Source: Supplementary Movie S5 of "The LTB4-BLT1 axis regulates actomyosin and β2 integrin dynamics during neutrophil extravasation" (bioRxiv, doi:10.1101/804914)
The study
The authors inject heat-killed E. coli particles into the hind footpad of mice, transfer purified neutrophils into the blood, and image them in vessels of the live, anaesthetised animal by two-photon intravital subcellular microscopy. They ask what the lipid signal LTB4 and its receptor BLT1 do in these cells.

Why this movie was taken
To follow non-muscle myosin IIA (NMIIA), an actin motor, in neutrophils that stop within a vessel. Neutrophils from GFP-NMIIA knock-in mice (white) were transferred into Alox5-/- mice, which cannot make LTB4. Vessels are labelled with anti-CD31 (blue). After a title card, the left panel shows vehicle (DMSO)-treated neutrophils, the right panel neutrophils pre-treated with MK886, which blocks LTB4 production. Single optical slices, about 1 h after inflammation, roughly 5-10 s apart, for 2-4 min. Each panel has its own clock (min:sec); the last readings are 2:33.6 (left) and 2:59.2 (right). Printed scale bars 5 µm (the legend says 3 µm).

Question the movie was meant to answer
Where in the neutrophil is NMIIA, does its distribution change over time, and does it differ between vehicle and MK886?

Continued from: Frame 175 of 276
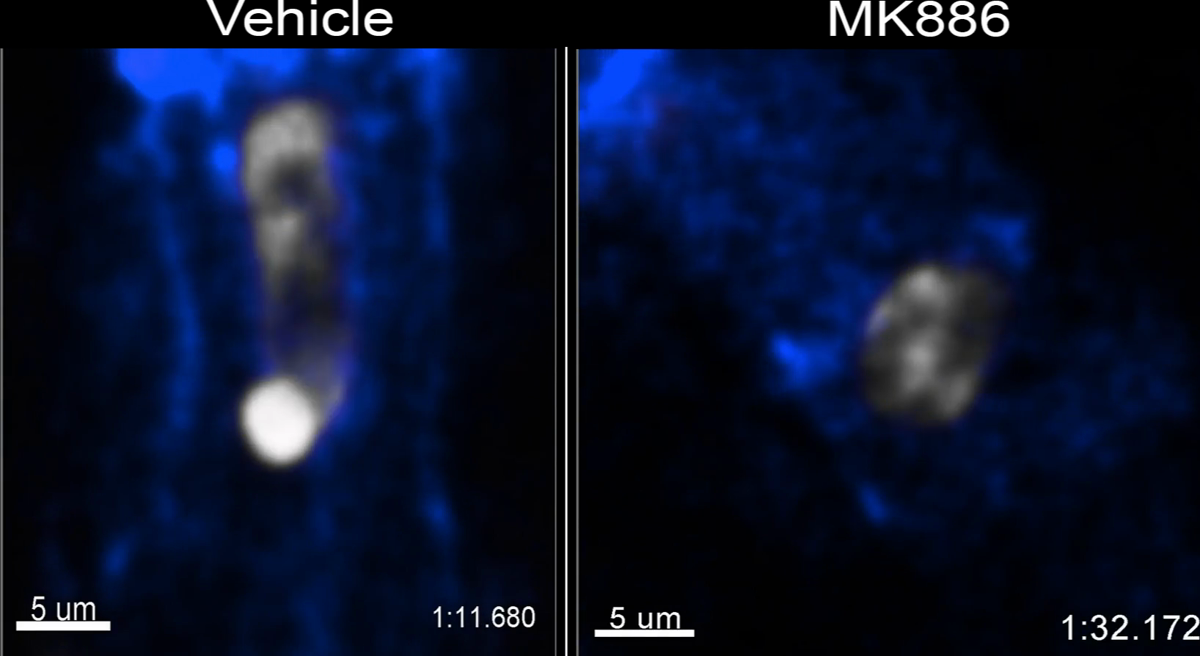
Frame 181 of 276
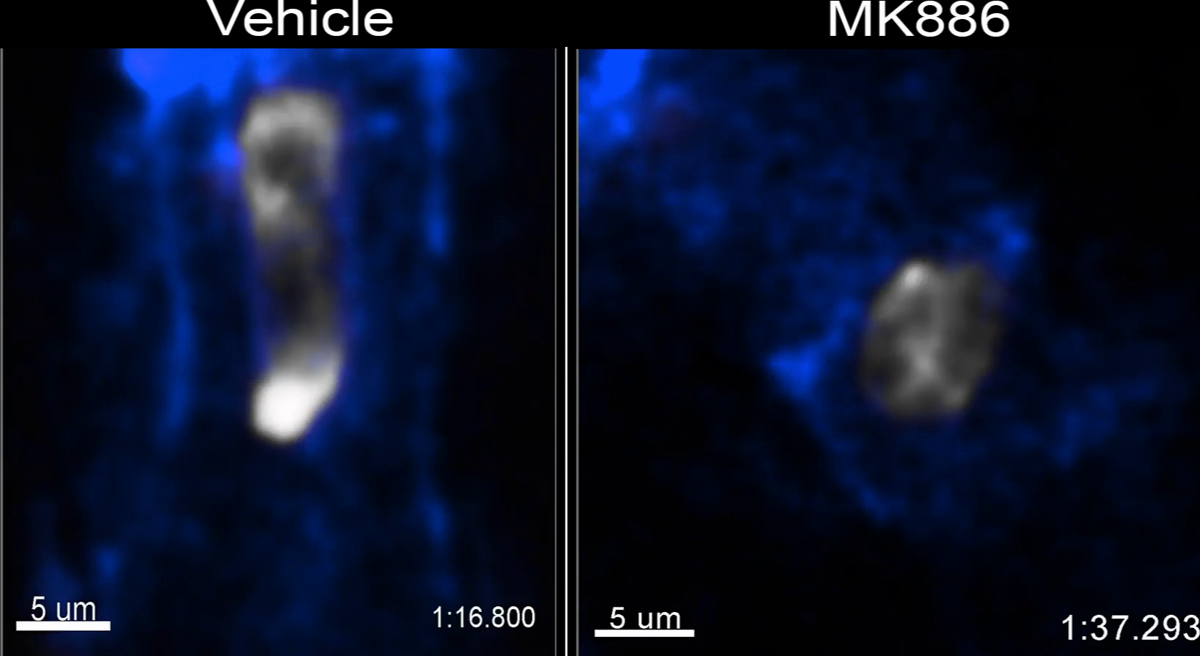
The vehicle neutrophil has entered the retraction phase of its crawl: its rear now moves faster than its front, so the cell body is being carried forward as well as stretched. In 5 s the rear edge follows by about 1.3 µm while the front gains roughly 0.6 µm, shortening the cell from about 19.5 to just under 19 µm. The round NMIIA knob becomes a slanted cap that merges with the shaft, and motor now grades along one flank. Cortical contraction has probably overcome rear adhesion and is drawing the knob back into the body. The front broadens, with NMIIA outlining a larger dark pocket, perhaps a nuclear lobe arriving there. The apparent spread of motor could partly reflect a different slice, since the CD31-marked walls also change.

The MK886 neutrophil, also over 5 s, stays compact and nearly in place. Its NMIIA rearranges into a branching internal network with a small cortical focus, but no contractile rear forms. Changing CD31 detail makes that rearrangement uncertain.

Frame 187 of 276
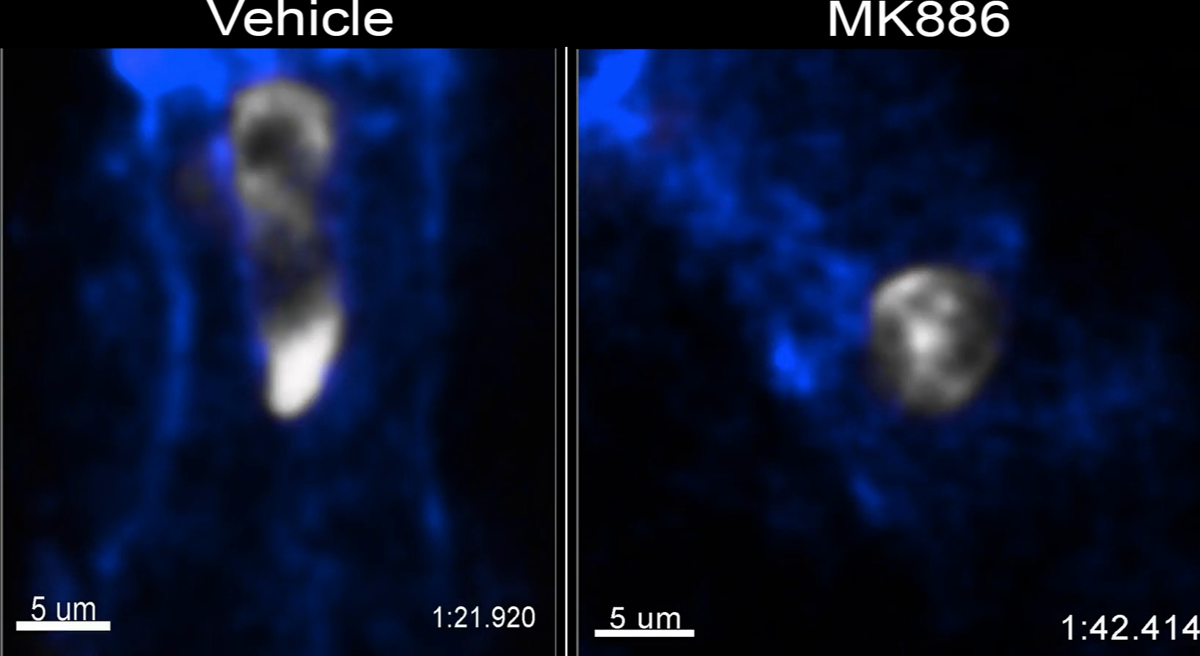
The vehicle neutrophil continues its retraction phase, and its contractile rear is now being drawn into a tail. In 5 s the rear again advances by about 1.3 µm against roughly 0.6 µm at the front, so the cell shortens from just under 19 to about 18 µm. The slanted NMIIA cap becomes a narrower, tapered wedge, still the cell's brightest region. This is the shape expected when motor pulls on a rear whose last adhesions are yielding at the tip. At the front, a faint NMIIA-positive bulge now stands out on the flank behind the CD31-bright spot, reaching about 1.5 µm farther toward the vessel wall than before. It is probably the start of a side protrusion, though a second cell entering the slice would look similar. The NMIIA-rimmed dark pocket moves with the front, consistent with a nuclear lobe carried along.

The MK886 neutrophil, also over 5 s, rounds up in place. Its NMIIA network condenses into a bright inner focus and a cortical arc on the side it favoured earlier. Contractile asymmetry can therefore return without producing travel here, but nearby CD31 texture changes strongly, so a different slice may explain much of this brightening.

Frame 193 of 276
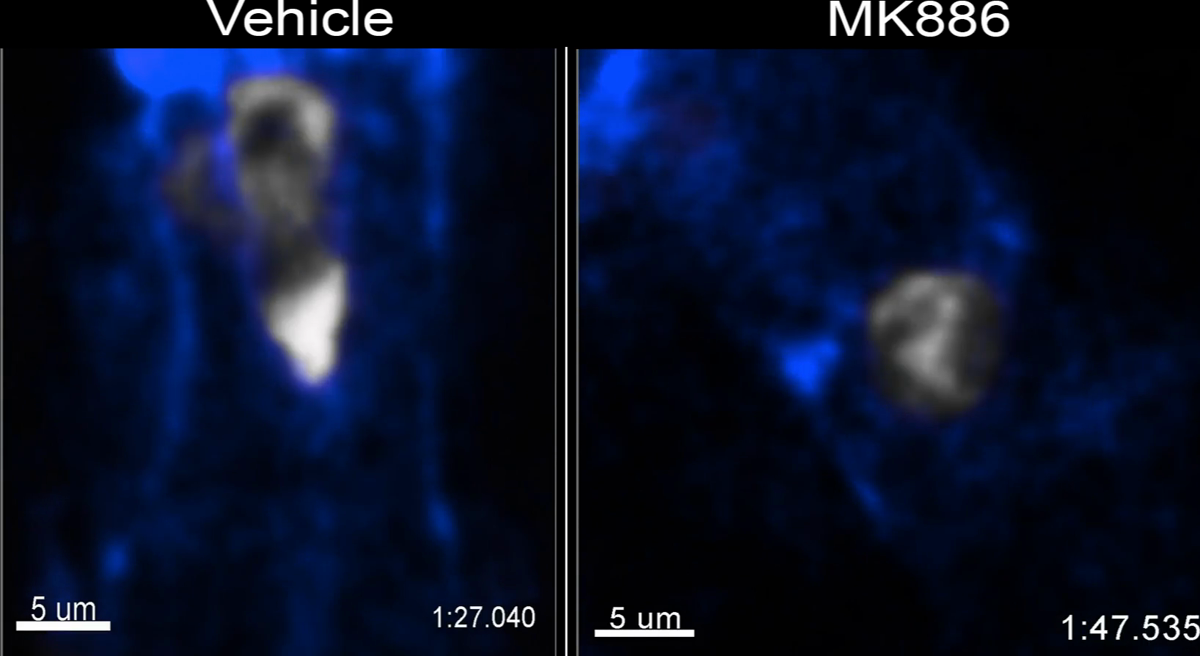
The vehicle neutrophil is retracting its rear faster while its front nearly stalls. In 5 s the tail tip advances about 1.7 µm along the vessel and swings toward one flank, against roughly 0.3 µm at the front, so the cell shortens from about 18 to 16.5 µm. The NMIIA-packed wedge sharpens to a point but stays broad where it meets the body, as expected if contraction is peeling the rear off its last, off-centre adhesion. The dark mid-cell stretch shortens and gains signal, probably as rear cytoplasm and motor are compacted forward. Beside the front, the faint NMIIA-positive bulge enlarges across a CD31-bright strip, reaching roughly 1 µm farther toward the vessel wall. Its signal runs on beneath the strip as a dim band that meets the body's flank, which favours a side protrusion of this cell working around or into the endothelium. Blur in a single slice could still join a second cell to it.

The MK886 neutrophil, also over 5 s, stays round and in place. Its bright focus and arc fade to a dim branched pattern just as the diffuse CD31 signal drops, which supports a change of slice behind much of the earlier brightening.

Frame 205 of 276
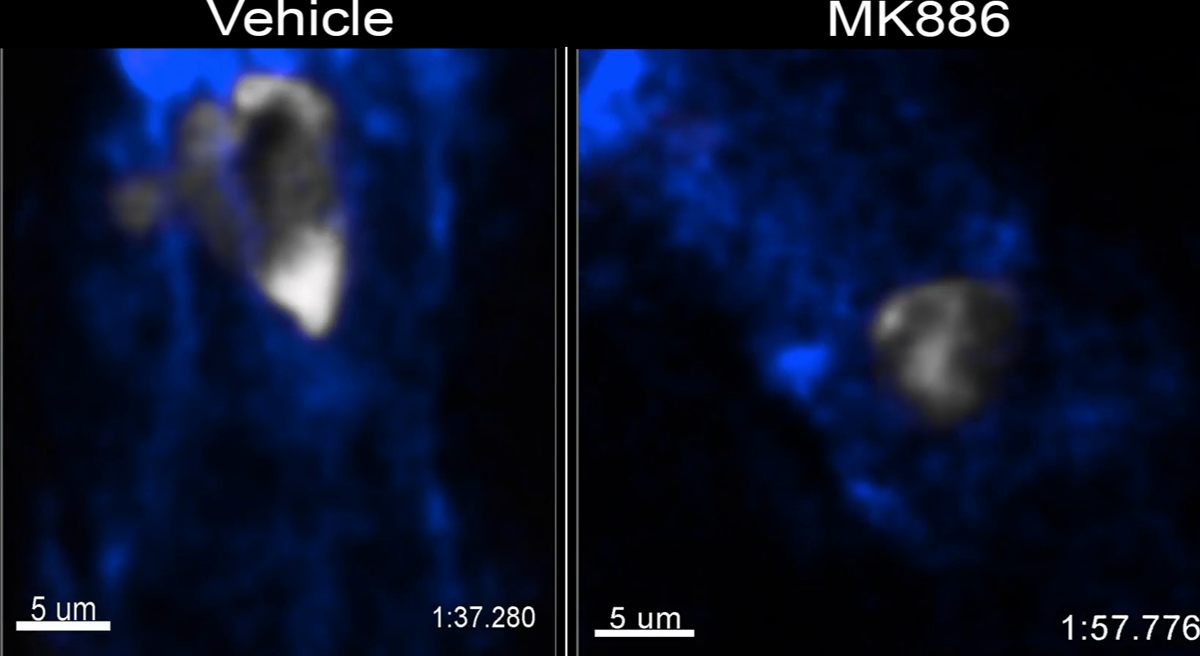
The vehicle neutrophil keeps hauling in its rear while the front is stalled, and it now appears to send cytoplasm sideways through the vessel wall. Over 10 s the NMIIA-packed tail follows by about 2.5 µm at a nearly even pace, so the main body shortens from about 16.5 to 14 µm. The faint side region enlarges beside it, and a rounded nub emerges and reaches about 1 µm farther in the last 5 s, beyond the CD31-marked wall. This favours a side protrusion of the same cell over a second neighbour, with rear contraction probably squeezing contents through a narrow path between or through endothelial cells. A CD31 strip still separates most of the two parts, however, and a single slice cannot prove continuity or exit. The protrusion carries much less NMIIA than the rear, as expected for a leading part.

The MK886 neutrophil, also over 10 s, becomes wedge-shaped with a central NMIIA streak and small cortical focus, but shifts little and forms no contractile rear.

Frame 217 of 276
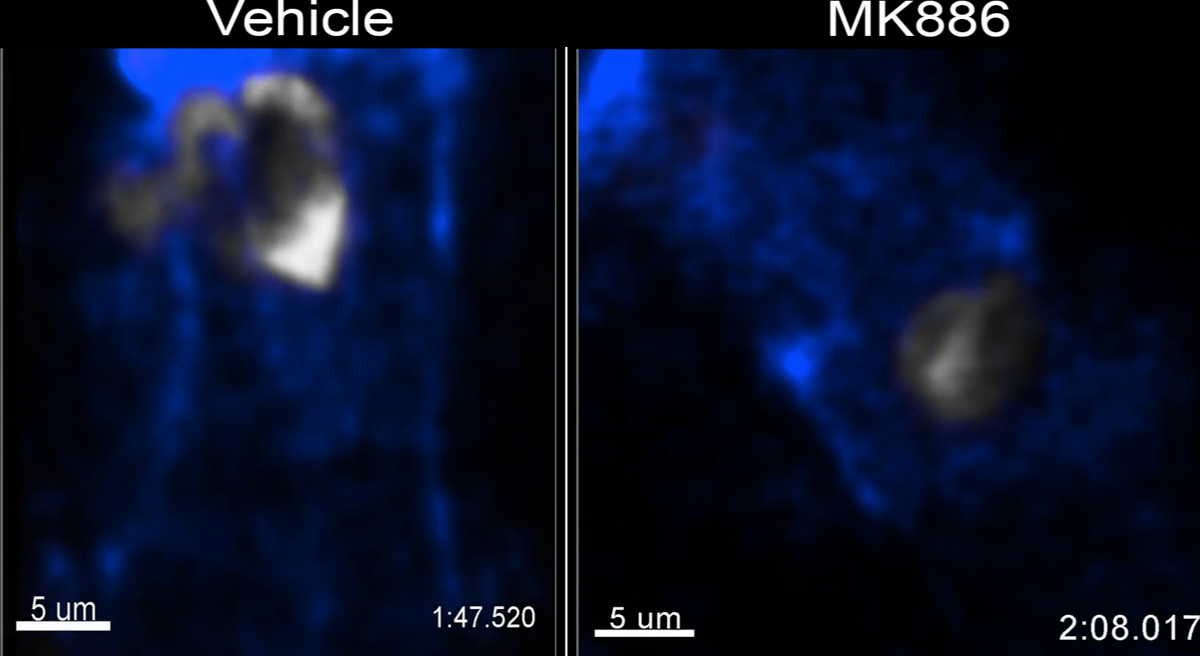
The vehicle neutrophil keeps pulling its rear toward a stalled front while enlarging the part that reaches through the vessel wall. Over 10 s the NMIIA-packed tail advances about 2.5 µm, almost evenly, so the main body shortens from roughly 14 to 11.5 µm. Its tip blunts as motor spreads up one flank. The side region becomes an NMIIA-positive arch around a CD31-positive core, meeting the body near its front and linking to a larger nub beyond the wall. This strengthens the single-cell reading: cytoplasm probably bends around endothelium, pressed outward by rear contraction. The large dark pocket stays in the body, so if it is nucleus, most of it has yet to cross.

The MK886 neutrophil, also over 10 s, rounds up and shifts about 1.3 µm away from a nearly fixed CD31-bright spot: its near edge draws in first, then the opposite side extends a small, dim nub. NMIIA remains a central streak without a rear cap, so the cell moves without building a contractile rear. Its total NMIIA signal falls by over a quarter while CD31 stays steady and the vehicle cell hardly dims. The cell may therefore be sliding out of the slice, or losing motor from it.

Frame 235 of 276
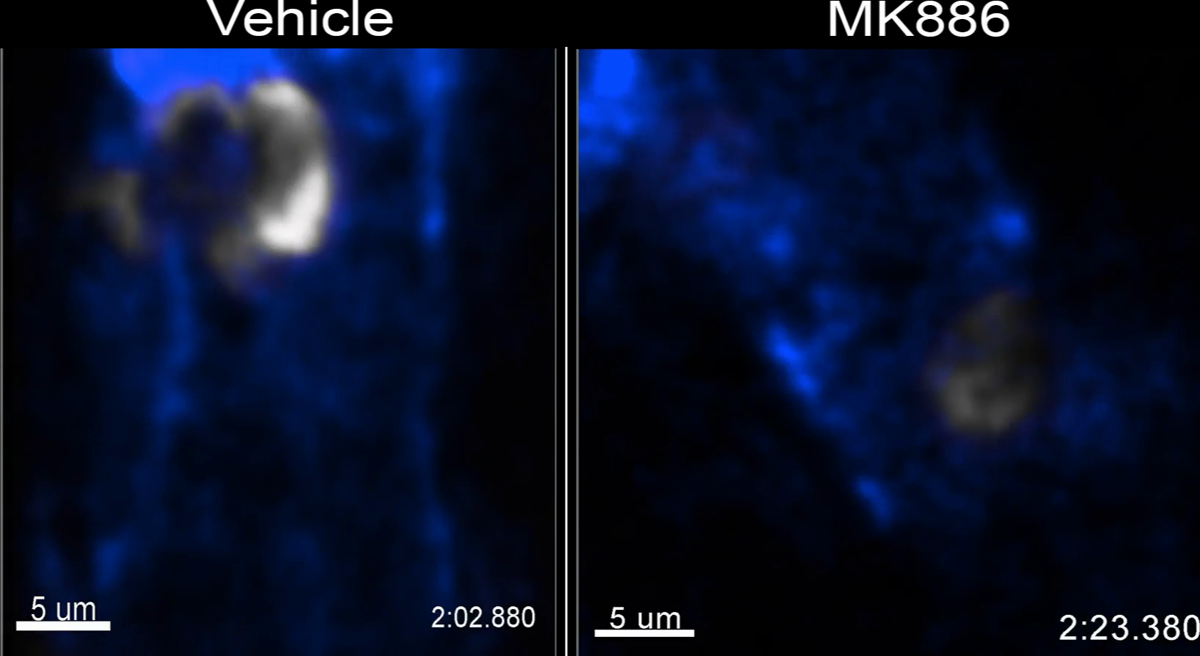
The vehicle neutrophil is compacting into its front as rear retraction slows, while the part beyond the vessel wall spreads farther out. Over 15 s the rear follows by about 1.7 µm, less with each step, and the main body shortens from roughly 11.5 to 9.5 µm. NMIIA changes from a pointed wedge into a curved band across the rear and outer flank, so contraction may now press cytoplasm sideways toward the wall. The outer nub reaches roughly 1.5 µm farther, but its link to the arch fades. Meanwhile, the myosin-poor space under the arch widens as the body's dark pocket narrows and fills. My view of that space as mainly endothelium is now less secure: a nuclear lobe could be entering it, or the slice may have shifted. A dim new lobe also grows beside the rear.

Over the same 15 s, the MK886 neutrophil keeps drifting away from the fixed CD31-bright spot. Its near edge draws in by about 1.3 µm, its dim far side advances by up to 1 µm, and its centre moves about 1.5 µm, so it can displace itself without a contractile rear. Its NMIIA streak fades into a patchy arc and its total signal falls by more than a third. Since CD31 keeps its overall brightness but changes pattern, the cell is probably leaving the slice, which weakens any reading of motor loss.

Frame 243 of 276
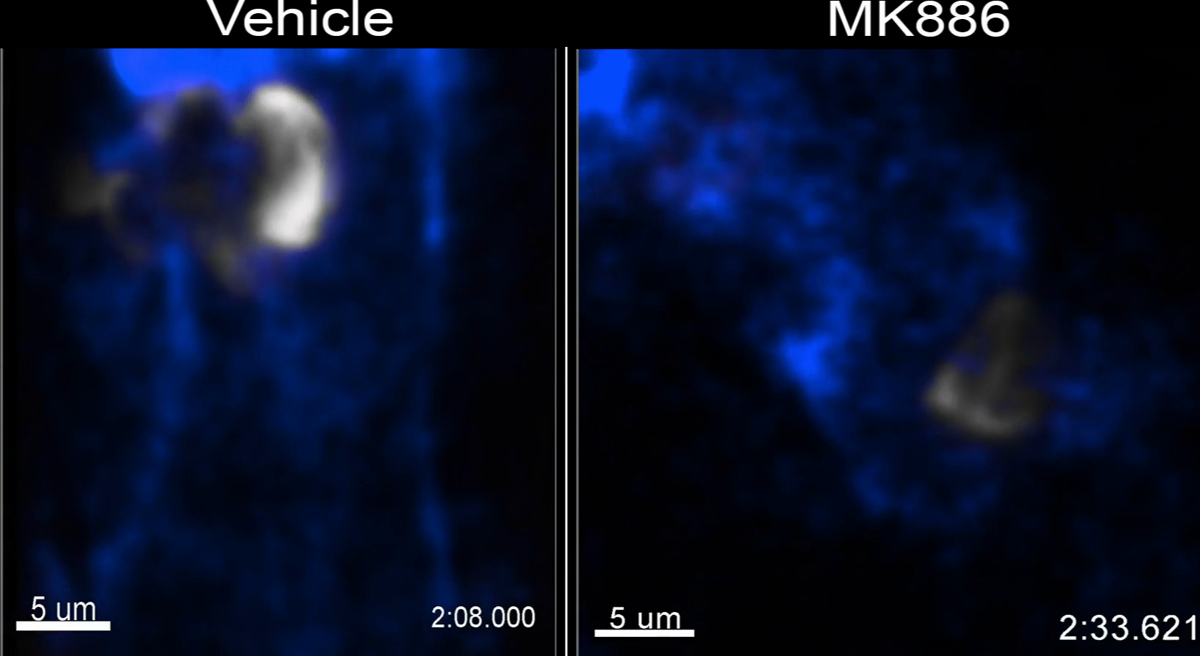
The vehicle neutrophil's rear retraction has nearly stopped: the rear follows by only about 0.3 µm in 5 s, while its NMIIA evens out into a smooth crescent. The motor is no longer packed mainly into one corner. The dark pocket beside it shrinks, so contraction may now tighten the outer flank rather than haul a tail. Beyond the vessel wall, the outer nub reaches at most half a micrometre farther, so its advance is slowing as it narrows and dims. The arch also fades, as CD31 signal appears across it. Cytoplasm may be thinning as it spreads, or that part may be leaving the optical slice, so completed exit is not shown.

The MK886 neutrophil, over 10 s, first keeps a patchy, oval form. In the last 5 s it becomes wedge-shaped as NMIIA gathers into a cortical band along one edge, brightest at a corner, while the opposite end dims. Asymmetry thus returns again while the cell's earlier drift stops, although the strongly changing CD31 pattern means a different slice could contribute.

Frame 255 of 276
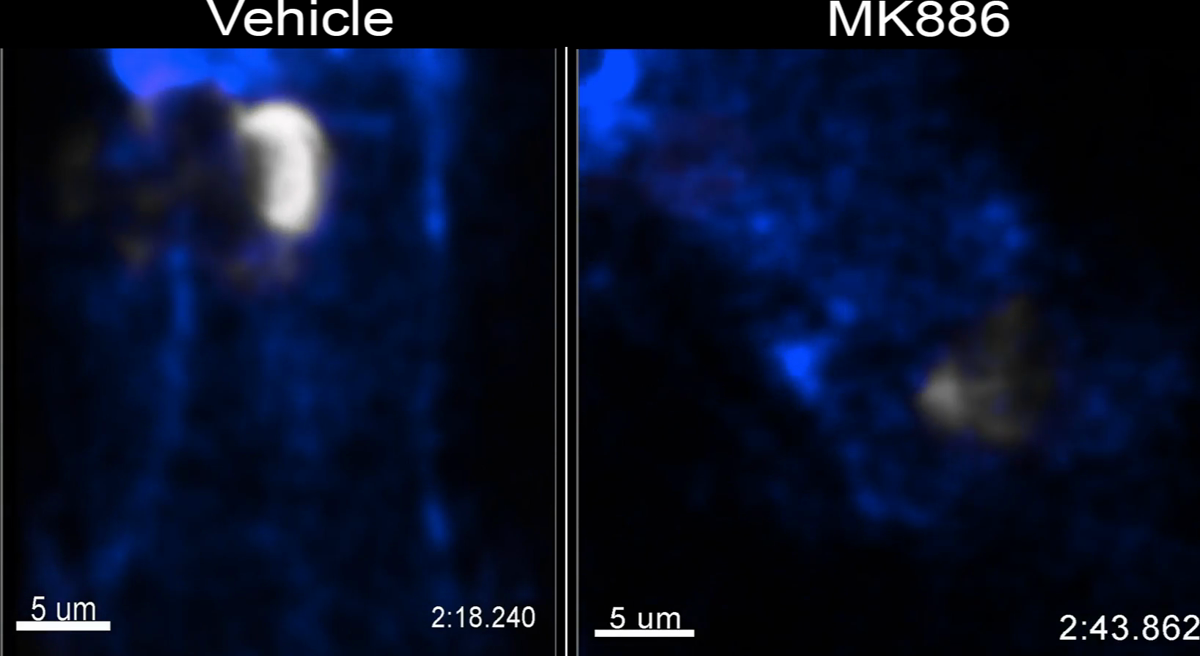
The vehicle neutrophil's remaining bright body is now contracting from both ends into a dense, NMIIA-filled bean. Over 10 s its length falls from about 9 to 7 µm: the old rear follows by nearly 1 µm, and the former front withdraws by a similar amount. The dark pocket fills, and the motor ends up along the flank opposite the part beyond the vessel wall. The contractile rear has therefore probably turned from lying along the vessel to facing across it, where it could push cytoplasm and nucleus outward. The broad myosin-poor space beside it could hold the displaced nucleus, but this is unlabelled. The outer nub and arch dim without clear advance, so thinning, motor loss or a slice shift remain possible, and exit is still unproven.

The MK886 neutrophil's band first dims and evens out, then NMIIA concentrates at the corner facing the CD31-bright spot. That corner reaches only about half a micrometre farther, so asymmetry changes again without sustained travel, and shifting CD31 texture leaves slice height as a possible contributor.

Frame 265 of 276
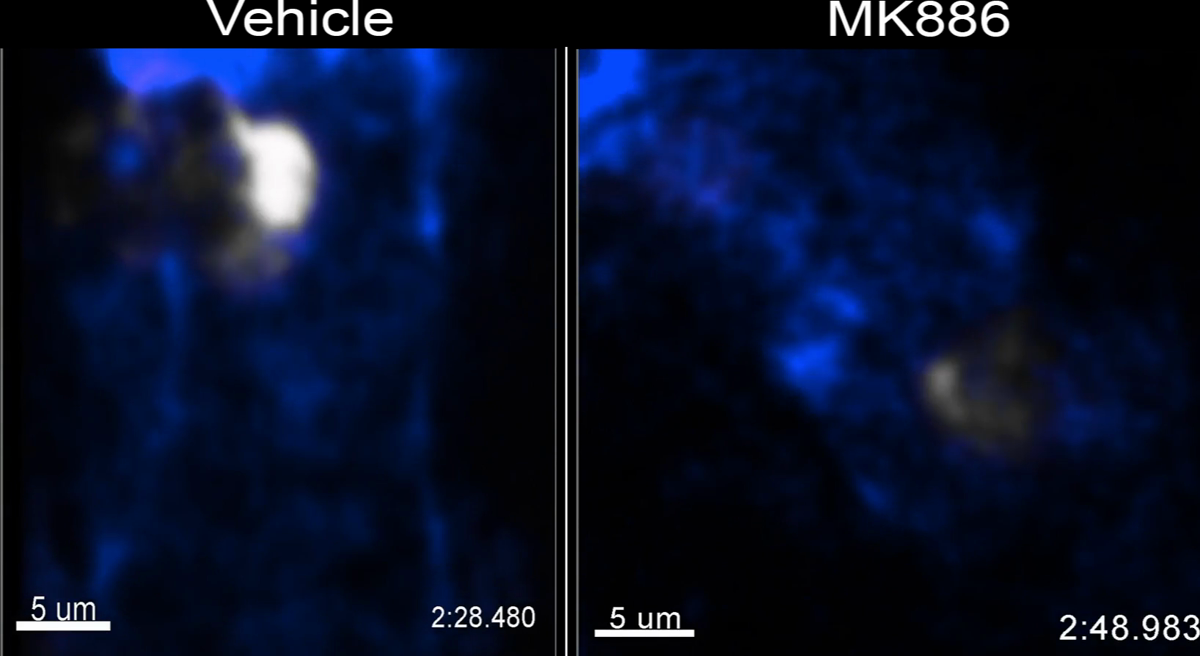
The vehicle neutrophil keeps compacting its NMIIA-rich rear, which still sits opposite the part beyond the vessel wall. Over 10 s, the bright bean shrinks from about 7 to under 6 µm long at a fairly steady pace. Its outer flank draws in by roughly half a micrometre, but both CD31-marked walls shift the same way by about 0.3 µm, so little of this is real movement toward the wall. The rear is therefore condensing in place rather than being hauled across. A tapered strand at its inner corner points towards the wall, as if cortex were under tension there. The myosin-poor space and the dim lobe by the old rear both gain faint NMIIA, so contraction is probably squeezing cytoplasm, and perhaps nucleus, out of the dense cap. A slice shift could add to this. The outer nub does not clearly advance, so exit remains unproven.

The MK886 neutrophil, over 5 s, spreads its corner focus into a curved cortical arc on the same side as the point blunts. Its myosin bias persists, but without compact rear contraction or travel.

